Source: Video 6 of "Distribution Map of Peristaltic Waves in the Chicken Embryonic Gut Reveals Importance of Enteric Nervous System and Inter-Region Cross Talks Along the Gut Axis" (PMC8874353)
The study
The authors dissect the gut behind the stomach from chicken embryos, pin it gently in a dish of warm culture medium (38.5 °C), let it rest for 10 min and film it. They turn the films into kymographs to map where contraction waves start and how they travel along the gut at different ages.

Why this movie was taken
It is the embryonic day 8 (E8) recording of the hindgut with the cloaca, the posterior end of the tract, to set beside E12 recordings. The embryo is untreated. It is a single view through a stereomicroscope, with no fluorescent marker; brightness shows only the tissue itself. The tube is the hindgut; the pale mass at the right is presumably the cloaca with surrounding tissue, though neither is labelled in the frames supplied. A white arrow may appear as an annotation by the authors. Images were taken at two frames per second; the printed clock (min:sec) runs from 00:00 to 01:23. "×20" is probably the playback speed. No scale bar is visible.

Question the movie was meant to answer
How do the hindgut and the cloaca each move at E8, and what relation in time, if any, do their movements have?

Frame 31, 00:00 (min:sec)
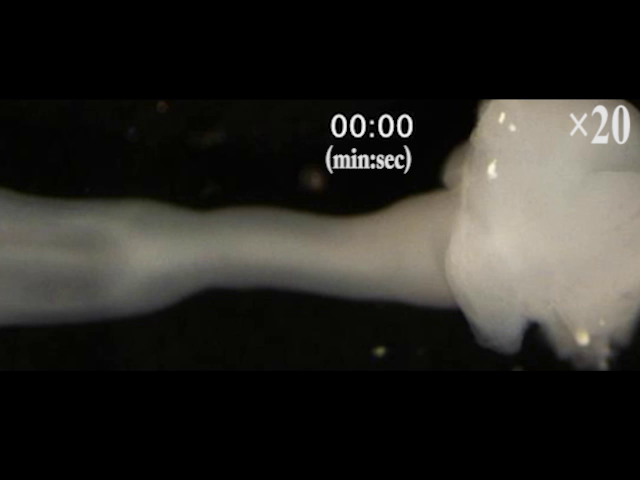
The chick hindgut at E8 is a young muscular tube, seen here joining the pale mass that is presumably the cloaca, the shared outlet of the digestive, urinary and genital tracts. Inside it, an epithelium lines the lumen, surrounded by mesenchyme and a ring of circular smooth muscle. Work on other embryonic chick guts indicates that contractions at this age are largely myogenic: calcium excitation spreads between muscle cells, probably through gap junctions, and each excited ring squeezes in turn. Enteric neural crest cells are only about now completing their colonisation of the hindgut, so neural control is probably immature. The recording asks whether the cloaca also contracts at this age, and whether its movements are timed to waves in the hindgut or run independently.

At the start, the hindgut is broad and translucent away from the cloaca, narrows to a more opaque waist, then widens again where it meets the cloacal mass. That waist could be a ring of contracted circular muscle, which would thicken the wall and close the lumen, or simply the resting shape of the tube. Only a change in its width or position can separate these. The cloaca's contour likewise gives a baseline, with no evidence yet of contraction.

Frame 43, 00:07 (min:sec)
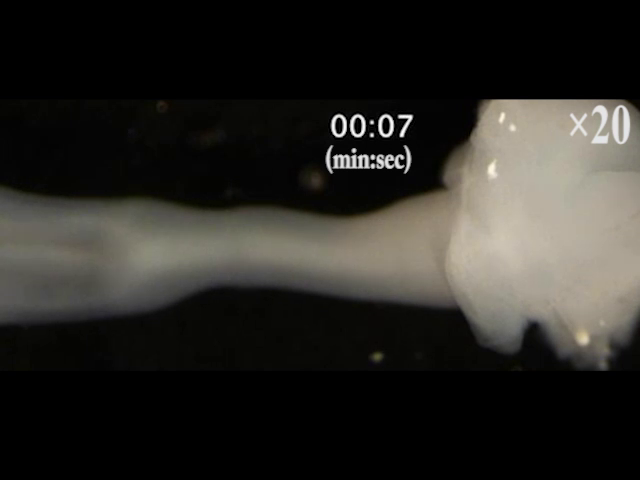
The hindgut is already carrying a contraction: a very shallow ring of shortened circular muscle sits where the broad tube tapers into the narrow waist, and it starts to creep toward the cloaca. Both outlines draw in there by a similar amount, so the tube is about 6% narrower at the ring, and in 7 seconds the groove moves by roughly a seventh of the waist's width. A closing from both sides that travels is what a peristaltic wave should do and what a bend or tilt should not. The rest of the waist keeps its width, so the waist itself is better explained by resting shape or steady tone.

A second, fainter constriction lies where the hindgut widens toward the cloaca, and it relaxes over the same seconds, from about 2.5% to 1%. It is probably the tail of an earlier wave that has almost reached the cloaca.

Waves this shallow and slow fit young muscle; earlier work on chick gut also describes E6 to E8 waves as shallow (PMC5319669). The cloaca stays still while the earlier constriction fades beside it.

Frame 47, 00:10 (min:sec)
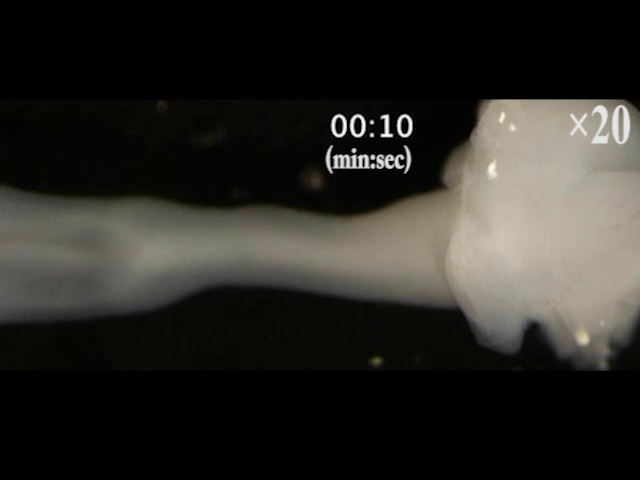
The hindgut's shallow ring keeps creeping along the start of the waist toward the cloaca, advancing by about a tenth of the waist's width in these 3 seconds while both walls stay drawn in by about 5% of the width. Circular muscle ahead of the ring is therefore being recruited as muscle behind it lets go. At this pace the wave needs about half a minute to travel one tube width, which is why a glance shows an almost motionless gut.

The older constriction near the cloaca is almost gone. The broad hindgut drifts slightly sideways with both edges together, so it is shifting rather than closing. The cloaca has not moved while the older wave died out next to it, so the fading of that wave has not set off a cloacal contraction so far.

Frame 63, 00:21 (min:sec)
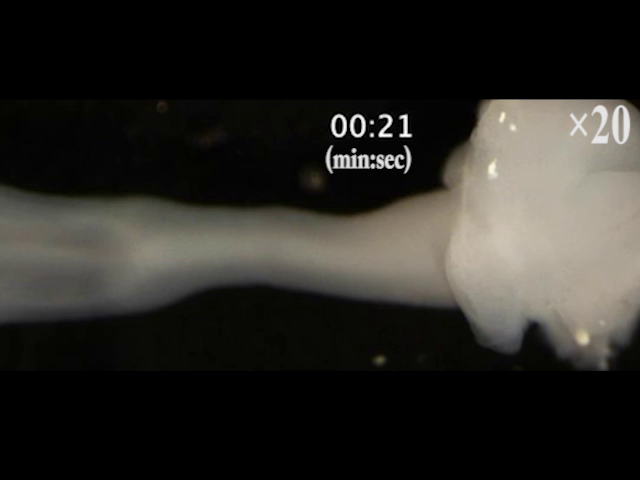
The hindgut's contraction ring moves on into the narrow segment, advancing toward the cloaca by about two fifths of the tube's width in 11 seconds. The undulations of both outlines travel together, and the tube stays about 4 to 5% narrower at the ring, so circular muscle is shortening around both sides while the outline behind returns to its resting width. The steady pace suggests that excitation passes from one group of muscle cells to the next. In embryonic mouse gut, calcium waves of this kind need L-type calcium channels and gap junctions (PMC11458798), but nothing here reports calcium.

The lumen of the broad hindgut looks nearly unchanged and its walls do not close, so no second ring follows. The older constriction near the cloaca has fully relaxed. The cloaca remains still, with the travelling ring still more than two tube widths away from it.

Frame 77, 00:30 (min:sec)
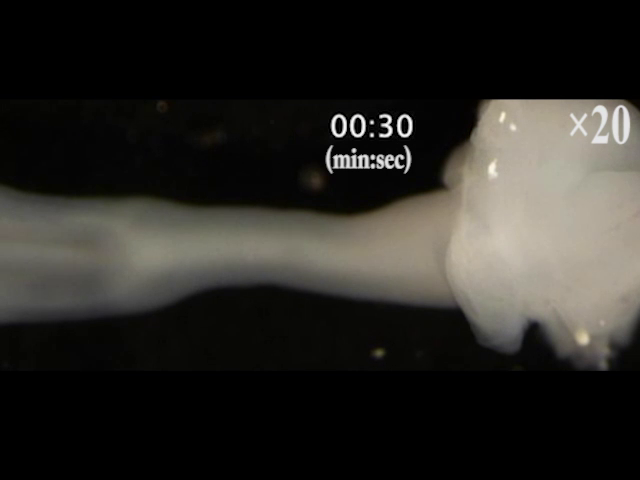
The hindgut's ring continues at nearly the same slow pace, moving another quarter of a tube width toward the cloaca in these 9 seconds without deepening. It has now run about one tube width along the waist since the start and narrows the tube by just under 5%. An even speed and depth are what an excitation renewed by each muscle group in turn should give, whereas a pressure pulse or a bend would not travel so regularly.

So small a squeeze probably moves little fluid. In the broad hindgut the lumen's blunt end looks a little fuller, but the outer walls hold, and a small focus change could look alike.

The cloaca still makes no movement. Hindgut and cloaca are therefore in different states, one carrying a wave and the other quiet, with the wave still distant.

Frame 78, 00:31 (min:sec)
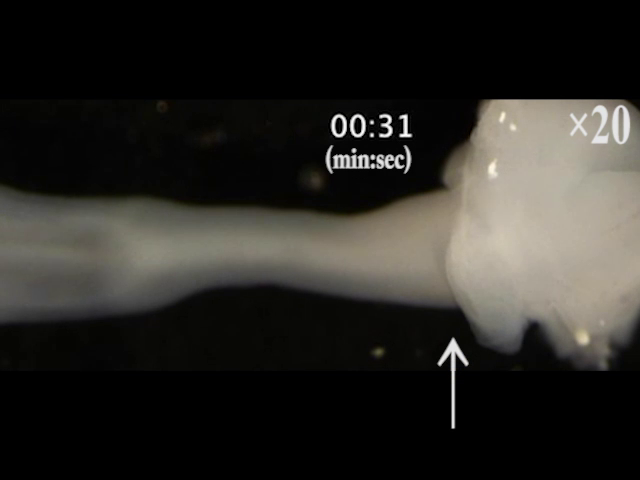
The hindgut's ring is midway along the narrow segment and moves too little in this second to see, while the cloaca stays still. The authors' arrow now points to the junction of hindgut and cloaca, more than two tube widths ahead of the ring, so it cannot be marking the arrival of this wave.

In the same study's E12 recording an arrow near the cloaca appears as the whole tube is pulled by a movement there. The arrow here therefore probably announces a cloacal contraction. If one comes, the cloacal flank should shift and the attached hindgut should be tugged bodily, with both edges moving together, whereas the travelling ring draws the two edges toward each other. The timing matters: a contraction now would find the wave only halfway to the cloaca.

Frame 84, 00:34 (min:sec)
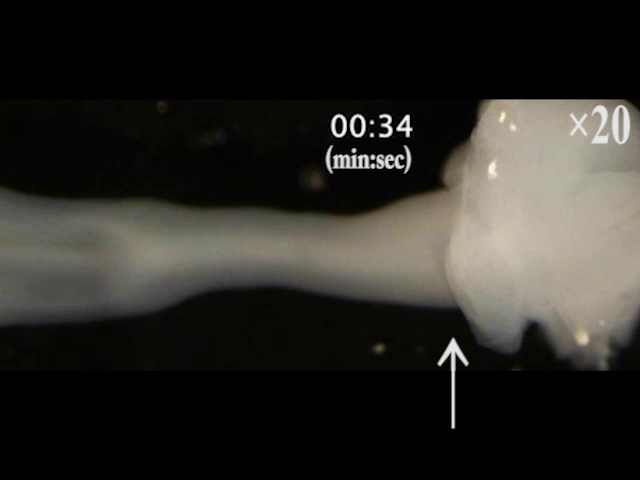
The hindgut is starting to be tugged as a whole, probably by muscle at or inside the cloaca. From about 33 seconds both edges of the broad tube swing the same way, with little movement near the junction, so the tube pivots about its attachment rather than closing. The cloacal flank facing the hindgut may just be beginning to shift toward it, at the limit of what can be seen.

The tube's swing slightly precedes the visible shift of the pale surface, so the active tissue may lie beneath that surface or at the junction itself. A nudge of the dish is not excluded yet, but debris in the dish has not moved with the tube.

The ring in the narrow hindgut carries on at its own pace, still more than two tube widths from the cloaca. If this is a cloacal contraction, it has begun without the wave arriving.

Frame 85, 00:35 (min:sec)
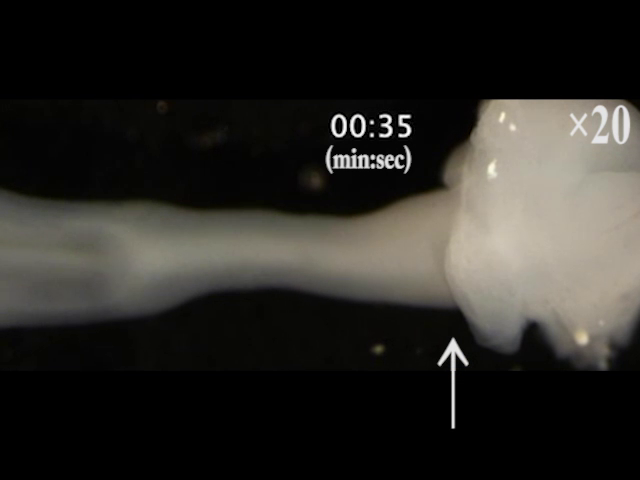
The cloaca is probably contracting now, and it pulls the hindgut with it. Within this second the broad tube's sideways swing nearly doubles, the tube slides slightly toward the cloaca, and the cloacal flank beside the free lobe edges toward the hindgut. Tissue approaching the junction from both sides suggests muscle shortening between them; the part of the mass farther from the hindgut moves much less, so the whole preparation is not simply drifting.

This movement is sudden compared with the wave: it appears along the whole visible hindgut almost at once, as a mechanical tug does, while the ring takes about half a minute to travel one tube width. In kymographs of older chick guts, such a simultaneous shift is the signature of the hindgut being pulled by an acute cloacal contraction (PMC10245550).

The ring itself remains in the narrow segment, well short of the junction.

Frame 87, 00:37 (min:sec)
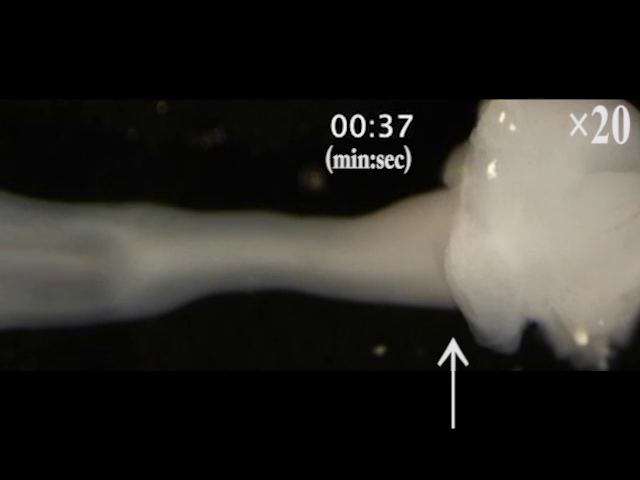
The cloacal contraction is probably still building. The flank beside the lobe moves further toward the hindgut, and the hindgut slides and swings further toward and around the junction, with both outlines shifting together. The tube's width changes only at the travelling ring, so the slide is not a second hindgut wave. Shortening of muscle in the cloaca or at the junction explains both movements at once; shortening along the hindgut would pull the tube but need not draw the cloacal flank and lobe after it.

The ring keeps its depth of about 5% while it is carried a little closer to the cloaca with the sliding wall. The tug thus moves the contracting muscle bodily without interrupting the wave. With the ring still about two tube widths from the cloaca, the two movements overlap in time but not in place.

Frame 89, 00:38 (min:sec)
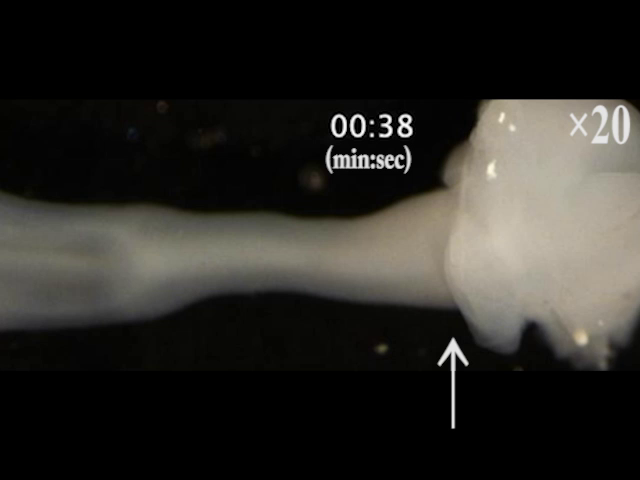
The cloaca is nearing the peak of its probable contraction. Its flank and lobe have moved toward the hindgut by about a fiftieth of the narrow tube's width, and the broad hindgut has swung sideways by about a tenth of that width, with both edges moving together. The pull has developed within some 5 seconds, much faster than the hindgut's wave crosses its segment, so the cloacal muscle seems to shorten almost as one unit.

The debris in the dish stays in place and the floating particle nearest the tube does not follow it, which argues against a knocked dish or a common current.

The hindgut's ring persists in the narrow segment, narrowing the tube by about 5% and still about two widths from the junction. The arrival of this wave therefore cannot have triggered the cloaca.

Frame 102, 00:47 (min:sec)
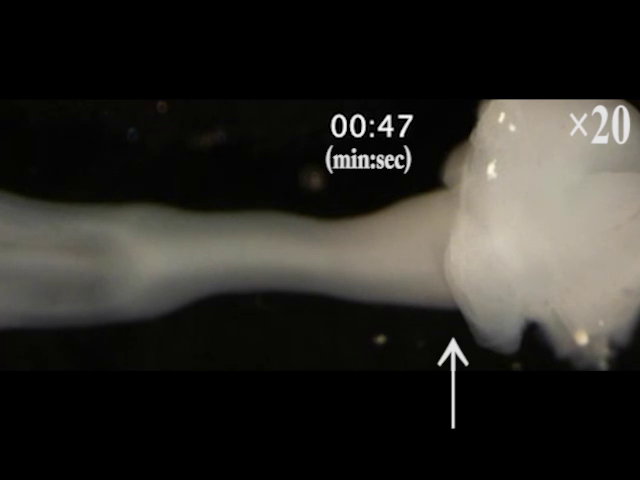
The cloaca reaches the peak of its probable contraction at about 39 to 43 seconds and then begins to relax. Its flank and lobe hold their position nearest the hindgut, then drift back, so that about half the shift is gone by 47 seconds. The broad hindgut, pulled aside by a tenth of the narrow tube's width, starts to swing back more slowly. A rise over a few seconds followed by a longer decay fits smooth muscle, which loses force gradually as calcium is cleared and myosin is switched off.

The hindgut's own ring travels through this tug undisturbed. It moves on by about a third of a tube width, into the cloacal half of the narrow segment, and draws in both outlines by similar amounts. The dent on the more steeply rising side looks clearer because it meets the slope of the widening tube.

The cloaca has thus contracted and begun to relax while the wave is still on its way.

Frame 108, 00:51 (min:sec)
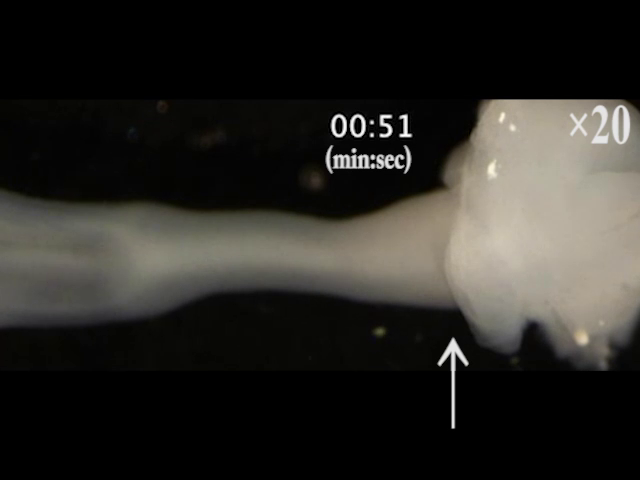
The hindgut's ring keeps approaching the cloaca, by about a tenth of a tube width in 4 seconds, and still narrows the tube by 5%. Both walls remain drawn in, so circular muscle is holding tension around both visible sides while the place of greatest shortening moves on.

The cloaca goes on relaxing. Its flank and lobe have recovered about two thirds of their shift, and the broad hindgut swings back with both edges together, as a tube should when the pull on its end eases. The two organs are now in opposite states: the hindgut carries an active wave while the cloaca lets go. The nearing of the wave has not renewed the cloacal contraction, though the ring still lies more than one tube width from the cloaca.

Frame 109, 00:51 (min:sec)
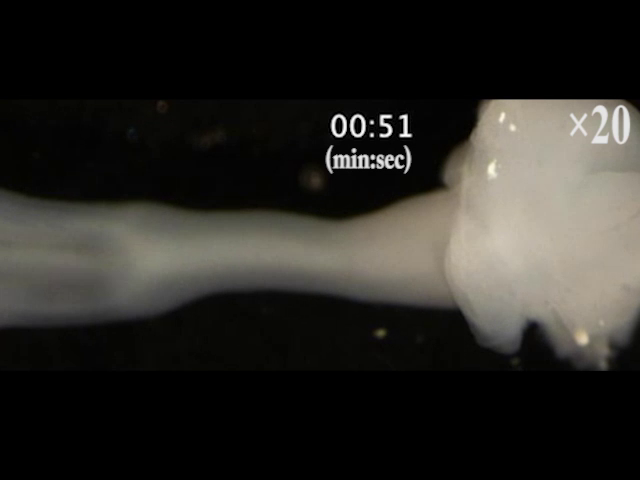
The hindgut and cloaca barely change within this second: the ring stays at the cloacal side of the narrow segment, and the cloacal flank has only a small part of its shift left to recover. The authors' arrow disappears. Its 20 seconds began just before the hindgut was tugged and spanned the cloaca's shortening and most of its relaxation, so it most likely marks that cloacal event.

Throughout the period of the arrow the hindgut's ring was travelling inside the narrow segment and never reached the arrow's tip. The two events were therefore simultaneous but in different places, and the cloaca did not wait for the wave. The next test is whether the cloaca contracts again when this wave reaches it.

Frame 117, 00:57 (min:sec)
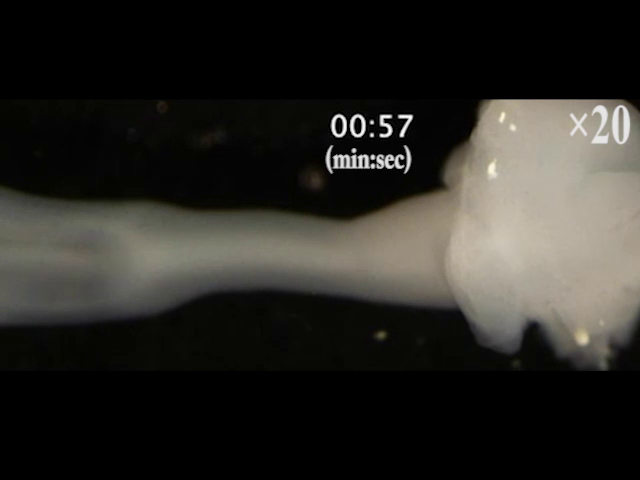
The hindgut's wave now enters the region where the tube begins to widen toward the cloaca. Over these 6 seconds the ring advances by about a fifth of the narrow tube's width, at much the same pace as before, and the outline behind it rises again as muscle there lets go. Both walls draw in by about 5% in total; the dent on one side looks like a sharp notch because it now meets the rising slope of the wider tube.

Excitation is probably still passing from one group of circular muscle cells to the next, as in other embryonic gut. The lumen cannot be seen at this place, so the squeeze need not close it.

The cloacal flank and lobe have almost returned to their resting position, and the broad hindgut continues to swing back. The cloaca shows no new contraction as the wave comes nearer; the ring's arrival at the junction would be the real test.

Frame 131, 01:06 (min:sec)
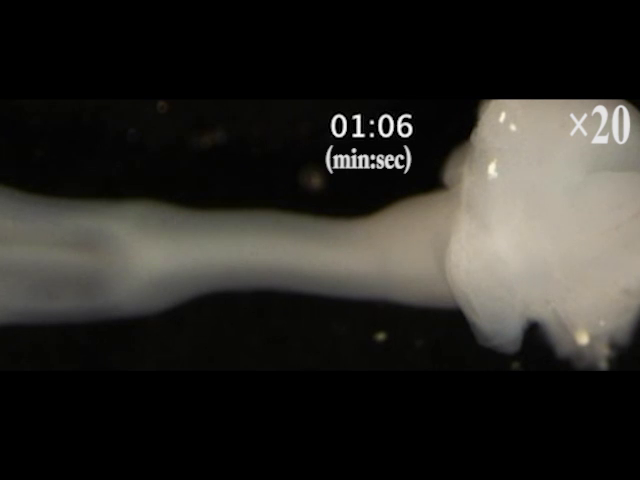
The hindgut's wave keeps its pace but begins to weaken as it climbs the widening part of the tube. The ring moves on toward the cloaca by about a quarter of the narrow tube's width in 9 seconds, close to its earlier speed, while its depth falls from about 5% to under 4% of the local width. Both outlines take part: one dent becomes rounder and the opposite edge carries a matching shallow hollow.

An unchanged speed with falling depth suggests that excitation still spreads but produces less visible shortening. The wall of the wider tube may be harder to draw in, or its muscle may be weaker; both are guesses.

The cloaca returns fully to rest by about 63 seconds and stays there. The wave is now less than one local tube width from the cloacal edge, with no cloacal response.

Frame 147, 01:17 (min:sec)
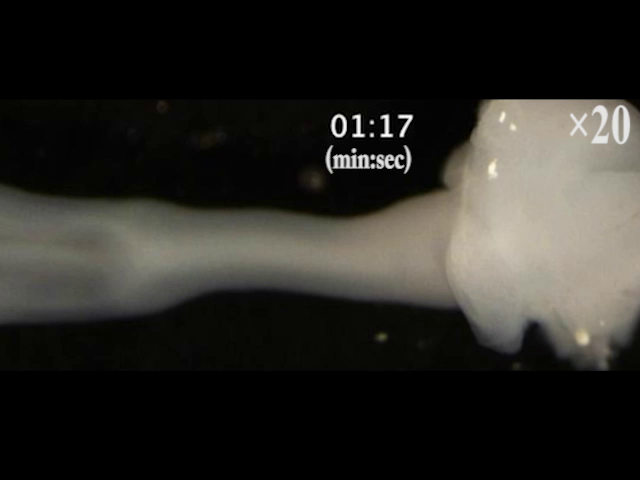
The hindgut's wave continues toward the cloaca and fades on the way. The ring advances by about a third of the narrow tube's width in 11 seconds, still at nearly its earlier speed, while the drawing-in of the two walls falls from nearly 4% to about 2%. The softer, broader outline is thus a weakening wave in motion rather than a dent that has stopped. By the end it is roughly half a local tube width from the cloacal edge.

Muscle force probably declines here, or the same force dents a wider wall less; excitation may still run ahead unseen.

The cloaca stays at rest throughout, and the hindgut shows no new tug. A wave has now come close to the cloaca without a contraction there, although its last stretch to the junction cannot be followed.

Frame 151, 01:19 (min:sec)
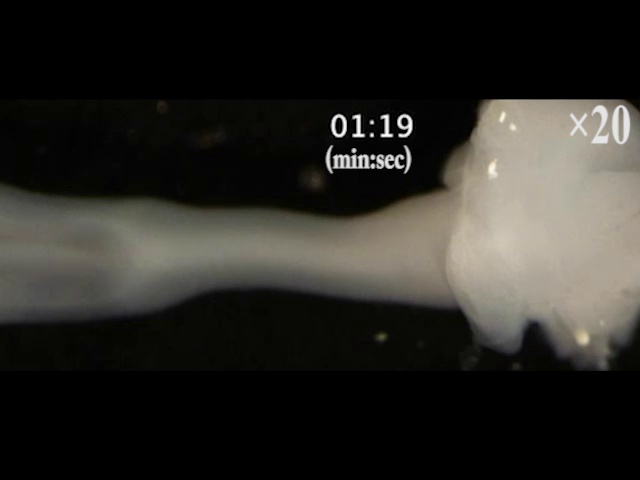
The hindgut's wave has almost died out near the cloaca: the ring is now little more than 1% of the local width deep and has crept only slightly nearer. The cloaca remains at rest, with no shift of its flank or lobe and no tug on the hindgut, in contrast to its earlier contraction, which moved both.

A faint, cloudy clump appears beside the free lobe at about 78 seconds and moves toward the hindgut side. With no cloacal movement to push it, it is most likely loose material carried by the medium. Another particle near the hindgut has also changed place over the recording, so slow currents are present in the dish, and no opening releasing the clump is visible.

The wave's fading has therefore brought no visible cloacal response so far.

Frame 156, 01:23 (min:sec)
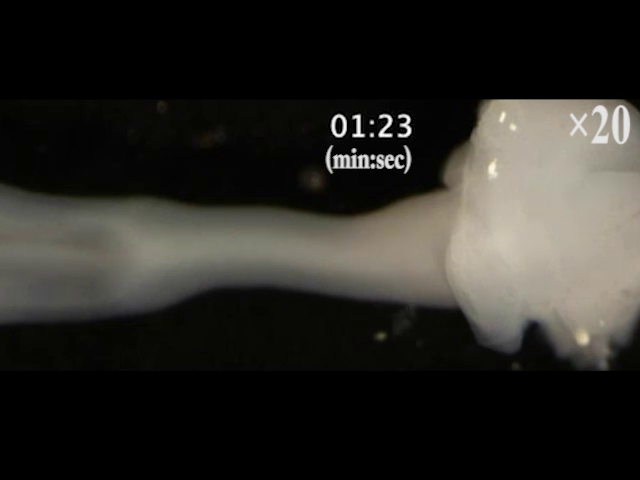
The hindgut is back near its resting outline, with the last trace of the wave less than 1% deep beside the cloaca, and the cloaca stays still. No new ring has followed in the narrow segment, so at least 80 seconds separate successive waves there; an average of about one per minute was found in the hindgut from E5 to E9 (PMC5319669). The clump drifts on beneath the hindgut in the medium, unrelated to any wall movement. The narrow waist remains after the ring has left it, so it is resting shape or steady tone rather than a wave.

At the recording's end, then, both organs have moved, but out of step: the hindgut carried one slow, shallow wave to near the cloaca, and the cloaca probably contracted once, while that wave was only halfway there. The wave's fading brought no second contraction. At E8 in this gut, the cloaca did not act on the wave's arrival, although one cycle cannot show whether a looser or delayed link exists.

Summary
The E8 hindgut moved throughout, but so slowly and shallowly that it looked almost still. At 0 s a ring of contracted circular muscle, about 6% narrower than the resting tube, lay where the broad hindgut tapers into the narrow segment. It drew in both walls and crept toward the cloaca at a nearly constant pace, about one tube width per half minute. It was midway along the narrow segment at 31 s, reached the widening part at about 57 s, and faded there from 5% to under 1% between 57 and 83 s. The tail of an earlier ring near the cloaca relaxed over the first 10 to 13 s. The cloaca was still until about 33 s. Then the whole tube swung sideways and slid toward the cloaca, while the cloacal flank and lobe moved toward the hindgut, peaking at 39–43 s and recovering by about 60 s. This is best read as one cloacal contraction that tugged the hindgut. The clump seen from 78 s drifted in the medium.

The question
The hindgut makes slow peristaltic waves running toward the cloaca, and the cloaca probably makes a quicker contraction that rises over several seconds and relaxes over some 20 s. In this recording they were not timed to each other. When the cloaca contracted, the hindgut ring was still about two tube widths away, and when this ring and the earlier one faded near the cloaca, no contraction was seen. In the study's E12 recording, by contrast, both tugs occur as a ring reaches the cloaca, and at E12 waves induced with light trigger cloacal contractions (PMC10245550). So wave arrival was not needed for the E8 contraction. The authors' arrow (31–51 s) spans it. Limits: this is one cloacal event in one gut, the movements are small, the last stretch to the junction could not be measured, and a response after 83 s, or one delayed by some 20 s from the earlier wave, is not excluded.

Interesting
The cloaca contracted without a wave arriving. Its muscle may have its own rhythm at this age; isolated E12 cloacae stop contracting, but contract irregularly when gap junctions are blocked, suggesting a latent rhythm that is normally suppressed (PMC10245550). Perhaps this suppression is immature at E8; confidence is low. Filming isolated E8 cloacae, with and without a gap-junction blocker, would test it.

The tube's swing began about a second before the pale surface visibly moved. The contracting tissue may lie inside the mass or at the junction. Calcium imaging of the cloaca together with the junction would locate it.

The wave kept its speed while it faded on the widening tube. I am moderately confident that excitation kept spreading but shortened the wall less, through weaker muscle or a wider wall. Calcium imaging across the junction over many waves would show whether excitation reaches the cloaca and fails to trigger it. If it does, the missing link is in coupling or nerve supply, which could be mapped by staining gap junctions and nerves at E8 and E12.

